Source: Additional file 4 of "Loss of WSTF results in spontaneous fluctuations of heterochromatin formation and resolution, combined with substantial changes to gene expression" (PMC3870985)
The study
The authors disrupt both copies of BAZ1B, the gene encoding the chromatin-remodelling protein WSTF, in hTERT-RPE1 cells (a telomerase-immortalised, diploid female human retinal pigment epithelial line), and test what loss of WSTF does to chromatin, including the inactive X chromosome, and to gene expression.

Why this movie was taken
It is part of the live imaging of heterochromatin in knockout cells. The cells are BAZ1B -/- clone D5 (both alleles targeted), transiently transfected by Nucleofection with HP1β-GFP (green). HP1β is a heterochromatin protein, so brighter green reports more HP1β-GFP, as expected where heterochromatin is concentrated. There is one green channel and one panel, with no DNA stain. Spinning disk confocal, 60X, one image every 10 min for 62 h 20 min (375 frames). No clock or scale bar is visible in the frames supplied. The authors note that frequent illumination may slow the cell cycle.

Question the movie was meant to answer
How is HP1β-GFP distributed inside the nuclei of these cells, and does its amount, pattern or position within the nucleus change over time?

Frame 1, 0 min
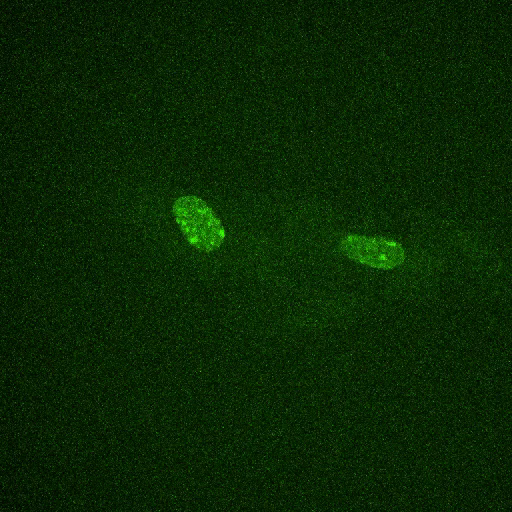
Two WSTF-null RPE1 cells are in interphase, each holding HP1β-GFP within a smooth, oval nucleus and concentrating part of it into foci over a diffuse nucleoplasmic pool. In the left cell the largest foci lie at or near the nuclear edge, with many smaller ones inside; the right cell has fewer distinct foci, again partly peripheral. That fits heterochromatin's usual preference for the nuclear lamina, though one optical section cannot fix each focus in depth.

From other work, HP1β binds methylated H3K9 through its chromodomain and dimerises through its chromoshadow domain, helping to keep chromatin compact. Individual molecules exchange within seconds to minutes, so a lasting focus marks a stable domain with constantly renewed protein. WSTF partners the ISWI ATPase SNF2H and is recruited to replicating chromatin, where its depletion by others increased heterochromatin and HP1 binding. The movie therefore asks whether these domains grow, shift or reorganise without WSTF.

Here, heterochromatin foci clearly form without WSTF, but no control cell is shown to say whether they are abnormal. The left nucleus is brighter, probably because transient transfection gave it more reporter. Without a DNA or Xist marker, no focus can be assigned to the inactive X.

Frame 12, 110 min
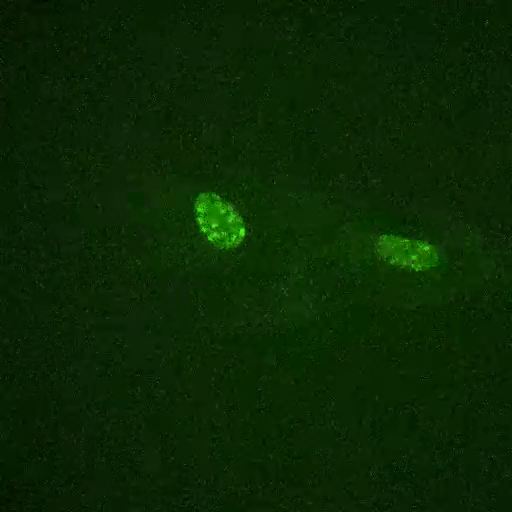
Both cells stay in interphase and keep their heterochromatin foci while their nuclei are moved and reshaped. The right nucleus drifts away from its neighbour until about 40 min, then is displaced back toward it by 60 min, shorter and tapered at its far end. By 110 min it has regained a blunter oval and moved beyond its starting position. The left nucleus turns more upright, then tilts back, and shifts by about a third of its length. Because the two move by different amounts, stage drift alone cannot explain this. Probably actomyosin and microtubule forces, coupled to the nuclear envelope as the cells migrate, are pulling on the nuclei.

In the left nucleus, one strong HP1β-GFP focus stays at the same edge through the rotation, suggesting a heterochromatin domain anchored near the lamina and carried with the nucleus. In the right nucleus, two strong foci near the end facing away from its neighbour are visible at 0, 60 and 110 min, so they too are lasting domains. Other foci vary in prominence, but focal tilt and video smoothing could cause that, so neither growth nor loss of heterochromatin is established.

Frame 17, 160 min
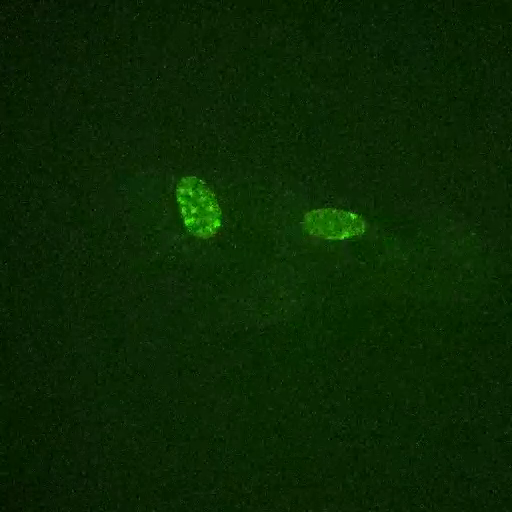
The right cell reverses its nucleus and carries it toward its neighbour while both cells remain in interphase. After a small further step away by 120 min, the nucleus turns back and covers more than one nuclear length by 160 min, moving fastest between about 130 and 160 min. It narrows along its path during the run, then broadens as it slows. That fits an elastic, lamina-bounded nucleus squeezed by cytoskeletal forces, probably actomyosin contraction or microtubule motors acting through the LINC complex, though tilt could also alter its outline. Faint cytoplasmic haze remains behind it, so the nucleus may be moving within an elongated cell or ahead of a trailing tail.

The left nucleus shifts less and turns more upright, still carrying its strong edge focus, which strengthens the case for a stable, anchored domain. The right nucleus keeps its two strong HP1β-GFP foci at the trailing end, where they already lay before the run, now on opposite margins. The interior looks smoother at 160 min, which a small roll or changed focal plane could explain. The run therefore moves the nucleus without carrying its main heterochromatin domains from one end to the other.

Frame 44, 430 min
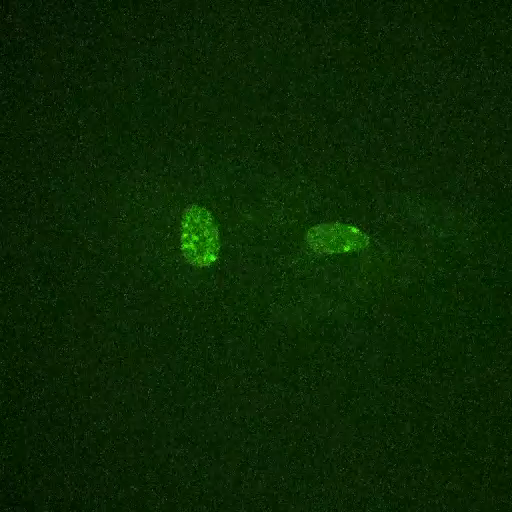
Both cells stay in interphase and hold their HP1β-GFP pattern while their nuclei are rocked rather than carried far. The right nucleus slides away from its neighbour and narrows by 250 min, returns by 300 min with its tilt reversed, then tips back and stays near that site, broader by 430 min. The left nucleus swings upright by 300 min and makes its largest shift, about half a nuclear length, between 380 and 430 min. Opposing, fluctuating cytoskeletal pulls on the nuclear envelope probably drive this.

In the right nucleus, the two strong foci on opposite margins near the end facing away from its neighbour remain in the same arrangement through the slide and return, clear at 250, 340 and 430 min. This suggests lasting, probably lamina-tethered heterochromatin domains. The left cell's edge focus dims by only about a fifth around 340–370 min, then recovers, which fits focal tilt better than loss and reassembly. No sustained heterochromatin gain or loss is evident.

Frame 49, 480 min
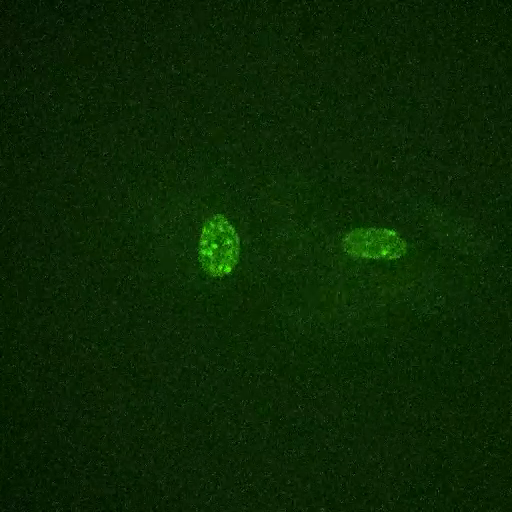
Both cells remain in interphase and keep repositioning their nuclei without dismantling their heterochromatin foci. The right nucleus first edges toward its neighbour by 440 min and moves sideways by 450 min. It then reverses and travels steadily away, ending over half a nuclear length from its 430 min position. Its long axis swings one way and back as it goes, suggesting a shifting balance of cytoskeletal pulls, probably from actomyosin and microtubule motors. The left nucleus shifts about a third of its length in the same general direction, mostly before 460 min. Some shared drift is possible, but the right nucleus's continued travel after the left has settled must be its own.

The right cell's paired marginal foci keep their arrangement through this rocking, strengthening the case for tethered domains; their weaker signal at 470–480 min could be focal tilt. The left cell's edge focus also persists. By 480 min its interior foci stand out more sharply against HP1β-poor gaps, possibly nucleoli, but one frame cannot distinguish clustering from a new optical plane.

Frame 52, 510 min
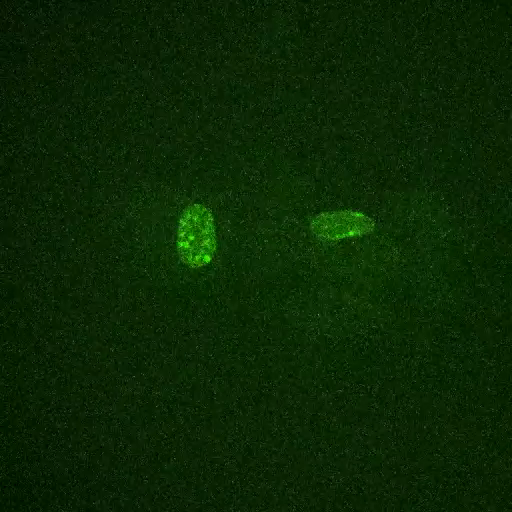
Both cells remain in interphase and carry their nuclei, with heterochromatin pattern intact, in the same general direction. The left nucleus shifts steadily, by over a third of its length. The right nucleus reverses its earlier retreat and moves similarly until 500 min, so shared drift could explain part of this. Its faster move over the last 10 min, about a third of its length toward its neighbour, is its own. Just before, its trailing end is drawn to a point; by 510 min that end is blunter. Probably rear cytoskeletal attachments resist a forward pull and then yield, letting the elastic nucleus recoil, though tilt could also alter its outline.

Its paired HP1β-GFP foci stay on opposite margins and by 510 min hug the edge, the upper one drawn out along it, as expected if these domains are lamina-tethered. In the left nucleus the edge focus and the main interior foci from 480 min persist in the same arrangement, so they look like lasting domains rather than a one-frame fluctuation.

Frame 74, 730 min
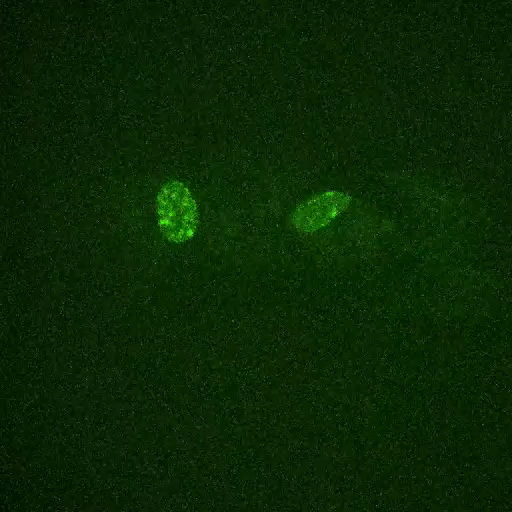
The right cell shuttles its nucleus back and forth while its neighbour's mostly pivots, and both stay in interphase. The right nucleus shifts sideways by over half its length between 580 and 620 min, then moves toward its neighbour by 660 min. It is thrown back more than a full length by 690 min and returns by 730 min, its long axis rocking throughout. The nuclei end about as far apart as at 510 min, so their similar net shifts could be shared drift, but the excursions between are the right cell's own. Faint haze, probably cytoplasm, stays spread on the side away from its neighbour, so the nucleus may be moving within a cell body that travels less, pulled alternately by opposing cytoskeletal forces.

The left nucleus tilts progressively until 690 min, then swings upright, carrying its edge focus and interior cluster with it. The right nucleus's paired marginal foci recur through the rocking; they are less prominent at 690 min, probably from focus or tilt, and both are clear again at 730 min. These HP1β-GFP domains therefore keep their places for nearly four hours, with no sustained gain or loss of either pair member.

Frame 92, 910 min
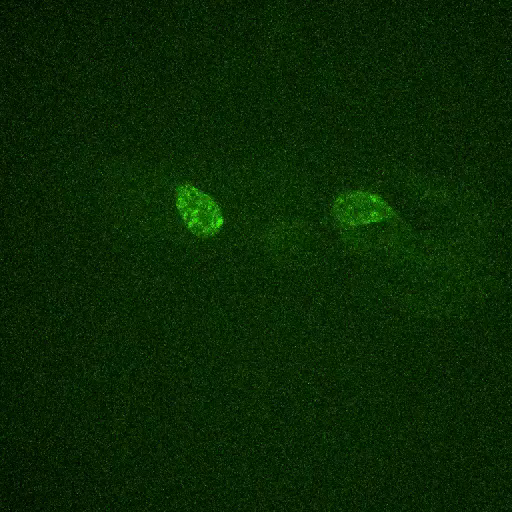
Both cells stay in interphase and keep their heterochromatin foci while their nuclei turn and become asymmetric. The right cell rotates its nucleus steadily in one direction, from one tilt at 730 min through level near 790 min to the opposite tilt by 850 min, and moves it about two-thirds of its length away from its neighbour. The left nucleus moves about a third as far as its own length in the same direction, so part of this may be drift; most of the extra separation arises before 800 min.

The right nucleus is slender and slightly bent at 760 min, then tapers by 880 min toward its far end, where faint, probably cytoplasmic haze extends. It is broader and shorter at 910 min but still tapered. Cytoskeletal tension is probably concentrated there. The left nucleus tilts and narrows at one end after about 850 min.

The left edge focus turns with its nucleus, and the right nucleus's paired marginal foci remain near the tapered end, supporting tethered domains that withstand deformation. The finer-looking interior foci at 910 min do not establish dispersal, since that frame is also noisier.

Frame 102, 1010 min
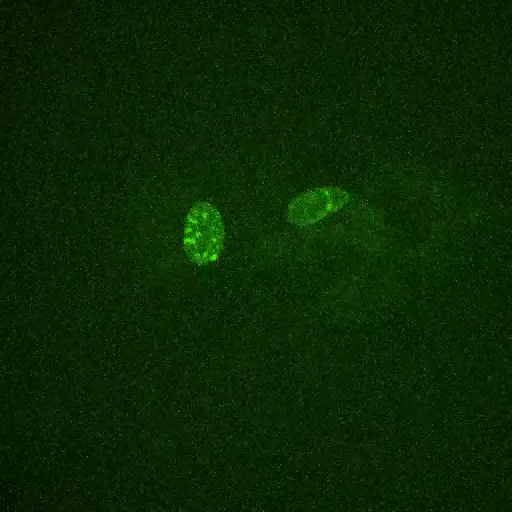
Both cells remain in interphase, and the right one drags its nucleus back toward its neighbour, probably creasing it. That nucleus edges away until 940 min, swings through level to the opposite tilt, and then accelerates, covering about three-quarters of its length between 980 and 1010 min as it becomes slender. Its narrow end and the faint, probably cytoplasmic haze trail behind. The pattern again fits a forward cytoskeletal pull against rear resistance.

By 1010 min an HP1β-GFP line crosses this nucleus, setting off a small rear lobe. It probably marks a nuclear-envelope fold, where lamina-associated heterochromatin is seen edge-on. The paired marginal foci may lie along it, but this single frame cannot exclude overlapping lobes or redistributed heterochromatin.

The left nucleus turns upright by about 980 min and shifts about a third of its length, its edge focus turning with it. Its interior foci look distinct again, so their finer appearance at 910 min was probably noise or focus rather than dispersal.

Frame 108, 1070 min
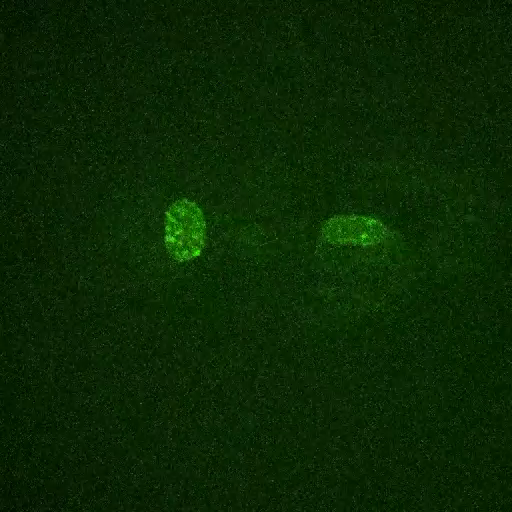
The right cell reverses its nucleus, probably smoothing out the crease as it does so. The nucleus first shifts sideways, then retreats from its neighbour mostly between 1020 and 1040 min, swinging level by 1060 min. The gap grows by nearly a nuclear length overall, partly because the left nucleus moves the opposite way after 1040 min, so shared drift cannot explain it.

The HP1β-GFP line and small far lobe persist through 1030 min, so they were not a one-frame artefact. By about 1050 min the line has given way to separate foci, and by 1070 min two foci lie toward opposite sides near the far end of a smoother, blunter oval. That favours a reversible envelope fold, with lamina-tethered heterochromatin bunched along it, over lasting redistribution; tilt remains possible. Probably the elastic lamina re-expanded as the opposing cytoskeletal pulls changed.

The left nucleus tilts briefly, then rights itself, keeping its edge focus and interior foci. Both cells remain in interphase.

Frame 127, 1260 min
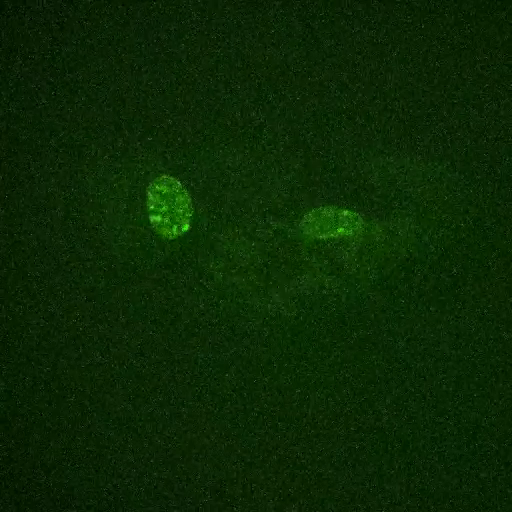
The right cell appears to spread cytoplasm toward its neighbour before its nucleus follows. Faint haze, probably that cell's cytoplasm, lies mostly below and beyond the nucleus until 1160 min, then extends into the space between the cells by 1200 min, while the nucleus is still moving away. The nucleus then reverses and covers over half its length by 1260 min. Possibly a new protrusion shifted the balance of cytoskeletal pull, though the haze's owner is uncertain.

The left nucleus swings about 50° one way between 1100 and 1200 min and back by 1260 min, and its edge focus turns with it to regain its former place. That is the clearest evidence yet for a lamina-tethered heterochromatin domain. The right nucleus keeps its paired HP1β-GFP foci near the far end; at 1260 min the lower one sits on a thin bright line along a flattened margin, probably peripheral heterochromatin seen edge-on.

Both cells stay in interphase, but their signal has not been constant. Since the start, the diffuse nucleoplasmic HP1β-GFP has fallen by about 30% in the left nucleus and a third in the right. The left nucleus's outline has grown by nearly a fifth, so dilution probably contributes there, alongside bleaching or falling plasmid expression.

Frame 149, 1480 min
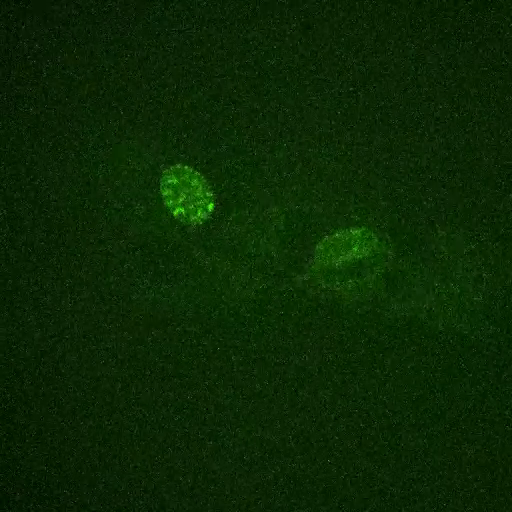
The right cell indents one long side of its nucleus, while both cells remain in interphase. The margin below is notched by 1330 min and concave from 1370 min, often lined by HP1β-GFP. By 1480 min a dark curved gap separates the bright nuclear body from a dim crescent. The crescent is probably perinuclear cytoplasm, with the centrosome, organelles or an unlabelled neighbour pressing into the envelope; a folded or out-of-focus nuclear lobe is the main alternative. The cell also moves its nucleus sideways after 1330 min and tilts it; a step away from its neighbour at 1410 min largely reverses by 1440 min. Its paired foci stay on opposite sides of the nucleus throughout and remain clear at 1480 min, so indentation does not dismantle these domains.

The left nucleus drifts away until 1370 min, then returns about half its length toward its neighbour. It turns upright by 1410 min, then tilts beyond its 1260 min angle. Its edge focus and a lower focus on the other side rotate together, suggesting domains fixed in the nuclear architecture. Its outline keeps growing, now about a quarter larger than at the start, and its foci begin to stand out a little more as the diffuse pool fades. The right nucleus's diffuse pool dims too, by about a fifth here, so a shared loss or dilution of reporter is likely.

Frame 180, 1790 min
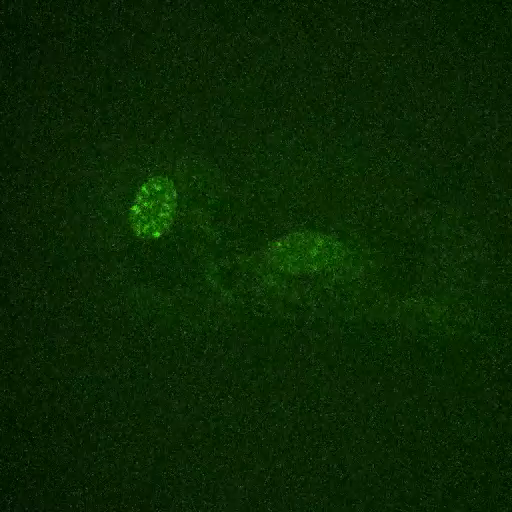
The right cell smooths out the indentation in its nucleus and then draws the nucleus toward its neighbour; both cells remain in interphase. By 1530 min the dim crescent extends past the nuclear outline as a faint band, and by 1580 min it has spread into haze beneath a flatter margin. That favours perinuclear cytoplasm over a folded lobe. The nucleus tips the other way by 1640 min, then levels by 1790 min. Between 1740 and 1790 min both nuclei shift the same way, so drift may contribute.

The right nucleus's two strong HP1β-GFP foci remain visible but come closer: from opposite sides at 1530 min to about two-thirds of that separation by 1790 min. Either the domains are moving together inside the nucleus, or the nucleus is rolling or flattening so that they overlap more in projection.

The left nucleus holds its tilt until about 1640 min, then rotates about 55°. Its edge focus moves to the lower pole and the second focus to the far side, keeping their relative places, as expected of anchored heterochromatin. Both nuclei have dimmed gradually: the diffuse pool is now down by over 40% in the left and nearly 60% in the right. Bleaching, dilution in broadening nuclei and falling plasmid expression could all contribute. In the left, foci fade less than the nucleoplasm, so their contrast rises.

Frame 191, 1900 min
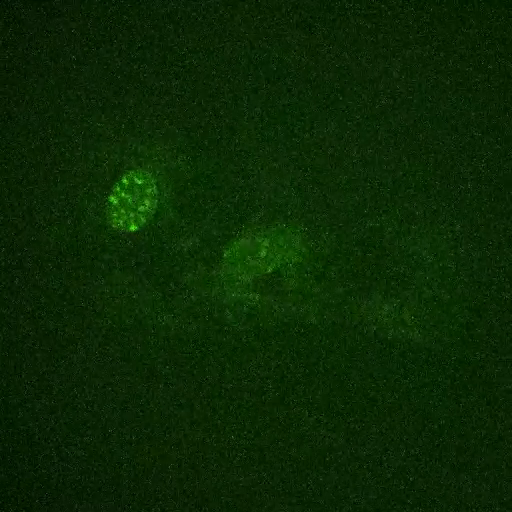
The right cell draws its nucleus toward its neighbour and indents the same long side again; both cells remain in interphase. The nucleus covers over half its length, mostly between 1830 and 1860 min, and tilts so that its far end rises. The left nucleus shifts about a third of its length the same way, so some drift is possible, but the narrowing gap must be the right cell's own movement.

By 1880 min a dark pocket lies against the right nucleus's lower margin, and by 1900 min the margin is concave around it, with faint, probably cytoplasmic haze below. The recurrence of an indentation here fits a perinuclear structure, perhaps the centrosome region or a large organelle, or an unlabelled neighbour, pressing into the envelope. A folded lobe remains possible.

The right nucleus stays dim, but its two main HP1β-GFP foci are still resolved, by 1860 min as a close pair inside the nucleus at about half their 1530 min separation. A smaller focus lies on the indented margin. Heterochromatin domains therefore persist although reporter has fallen. In the left nucleus, the lower-pole focus and interior foci keep their places, and they stand out over a nucleoplasm that is still slowly dimming.

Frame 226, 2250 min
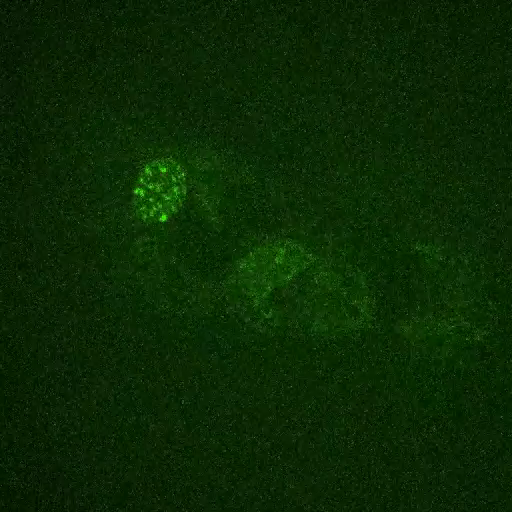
The left cell redistributes HP1β-GFP within its nucleus: the diffuse pool fades by over a tenth while the foci hold or gain brightness. By 2250 min about 16 foci stand well above the nucleoplasm, compared with about 12 at 1900 min, and the outline has grown by a further tenth. The nuclear edge is not appreciably sharper, so focus alone is unlikely. Probably more HP1β is being held in heterochromatin, while flattening thins the diffuse background. The nucleus shifts about half its length but barely rotates, and the lower-pole and side foci keep their relative places.

The right cell keeps an indentation against its nucleus. The nucleus is concave below until about 2020 min, then tilts, and by 2080 min its lower margin is a straight diagonal, still bordered by a dark gap at 2250 min. Faint, probably cytoplasmic haze curves beneath the gap. This long-lived arrangement again fits a perinuclear structure or neighbour pressing on the envelope, although a dim, folded lobe remains possible.

The right nucleus dims only slightly further, and its close pair of HP1β-GFP foci stays resolved through 2250 min. Its foci remain about as prominent, relative to their nucleoplasm, as at the start, so it shows no heterochromatin loss. Both cells remain in interphase, without rounding or chromosome condensation.

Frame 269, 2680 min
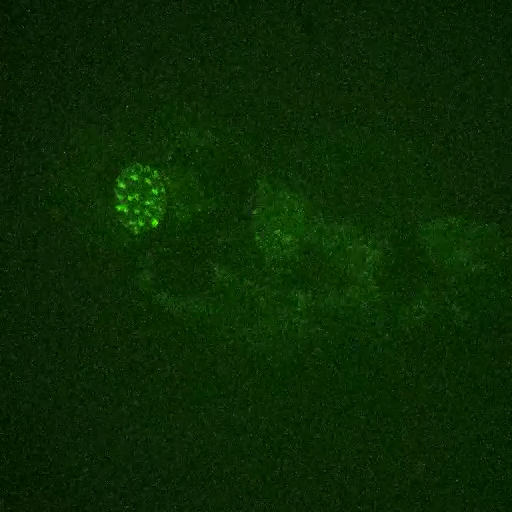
The left cell concentrates more HP1β-GFP into discrete foci. Between 2250 and 2680 min the foci brighten by about a tenth while the diffuse pool stays near its minimum, and about twelve now exceed twice the nucleoplasmic level, up from eight. Total nuclear signal has begun to rise since about 2400 min, so reporter accumulation or a flatter nucleus filling more of the focal plane may add to real heterochromatin binding. The nucleus turns about 20–25°, mostly after 2460 min, and its lower-pole and side foci turn together.

The right cell loses its indented nuclear outline and carries its nucleus sideways. The notch fades by 2460 min as the nucleus becomes a fuller oval. The nucleus lies flatter at 2540 min, then turns upright and moves about its own length by 2680 min, while its neighbour shifts only about a third of a length in another direction, so cytoskeletal pulling is likelier than drift. Its HP1β-GFP is barely above the surrounding haze, yet its close pair of foci stays visible and turns with it, so these heterochromatin domains persist in a cell with little reporter.

From 2320 min the haze also surrounds dark, nucleus-sized ovals, probably nuclei of untransfected cells with autofluorescent cytoplasm. Some haze I assigned to the right cell may therefore belong to neighbours.

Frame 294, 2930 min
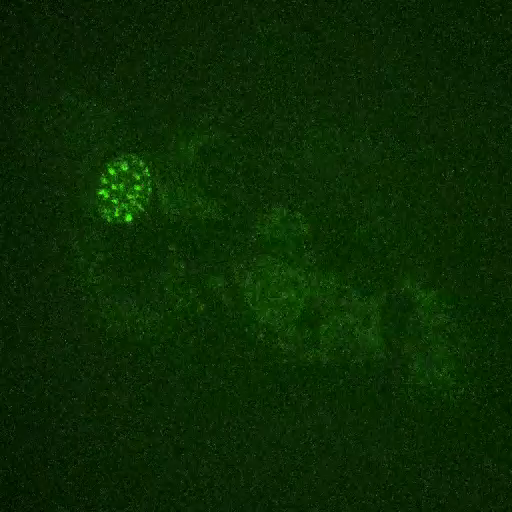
The left cell keeps loading HP1β-GFP into its established heterochromatin foci while rocking its nucleus. The foci and the total nuclear signal both rise by about a tenth between 2680 and 2930 min, without a change in nuclear size, so extra reporter probably binds the same domains. By 2850 min the nucleus has turned back about 20°; it swings the other way by 2890 min and returns by 2930 min, shifting by no more than about a third of its length. The lower-pole and side foci turn together, as expected of domains fixed in one nuclear framework.

This cell has not visibly divided in almost 49 hours, although RPE1 cells elsewhere usually cycle in about a day. Illumination, reporter expression or WSTF loss could contribute, and without a control they cannot be separated.

The right nucleus is hard to see from about 2800 min, when its faint signal nearly matches the moving haze around it. A close pair of foci like its own is still visible within a nucleus-sized patch in several frames to about 2900 min, and the dim, rounded patch at 2930 min is probably that nucleus. The haze spreading beside it is probably at least partly the right cell's own autofluorescent cytoplasm.

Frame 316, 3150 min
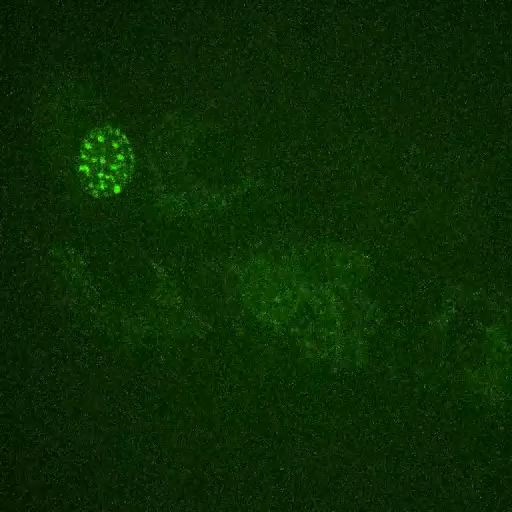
The left cell enlarges its nucleus again and brightens its heterochromatin foci while remaining in interphase after 52.5 hours without a visible division. The outline grows by about 7% and the foci brighten by almost a tenth over a barely changed diffuse pool, so HP1β-GFP is still accumulating preferentially in foci. This continues a slow trend rather than a one-frame change, and the nuclear edge is no sharper, so focus is an unlikely cause. The nucleus shifts by about half its length, mostly after 3000 min. It first turns about 15-20° by 3080 min, then swings back nearly 30° by 3150 min. The lower-pole and side foci turn through similar angles and the interior foci keep their relative places, again fitting domains held in one framework.

The right nucleus probably persists as a rounded patch, slightly brighter than the broad haze around it. A close pair of foci is visible in it in several frames, for example near 2990 and 3130 min, matching the pair followed earlier. The surrounding haze is then probably this cell's own cytoplasm. Haze also rims dark ovals, including one below the left nucleus, supporting untransfected neighbours. One hazy region moves out toward the opposite edge of the field, so shared drift cannot explain all this movement.

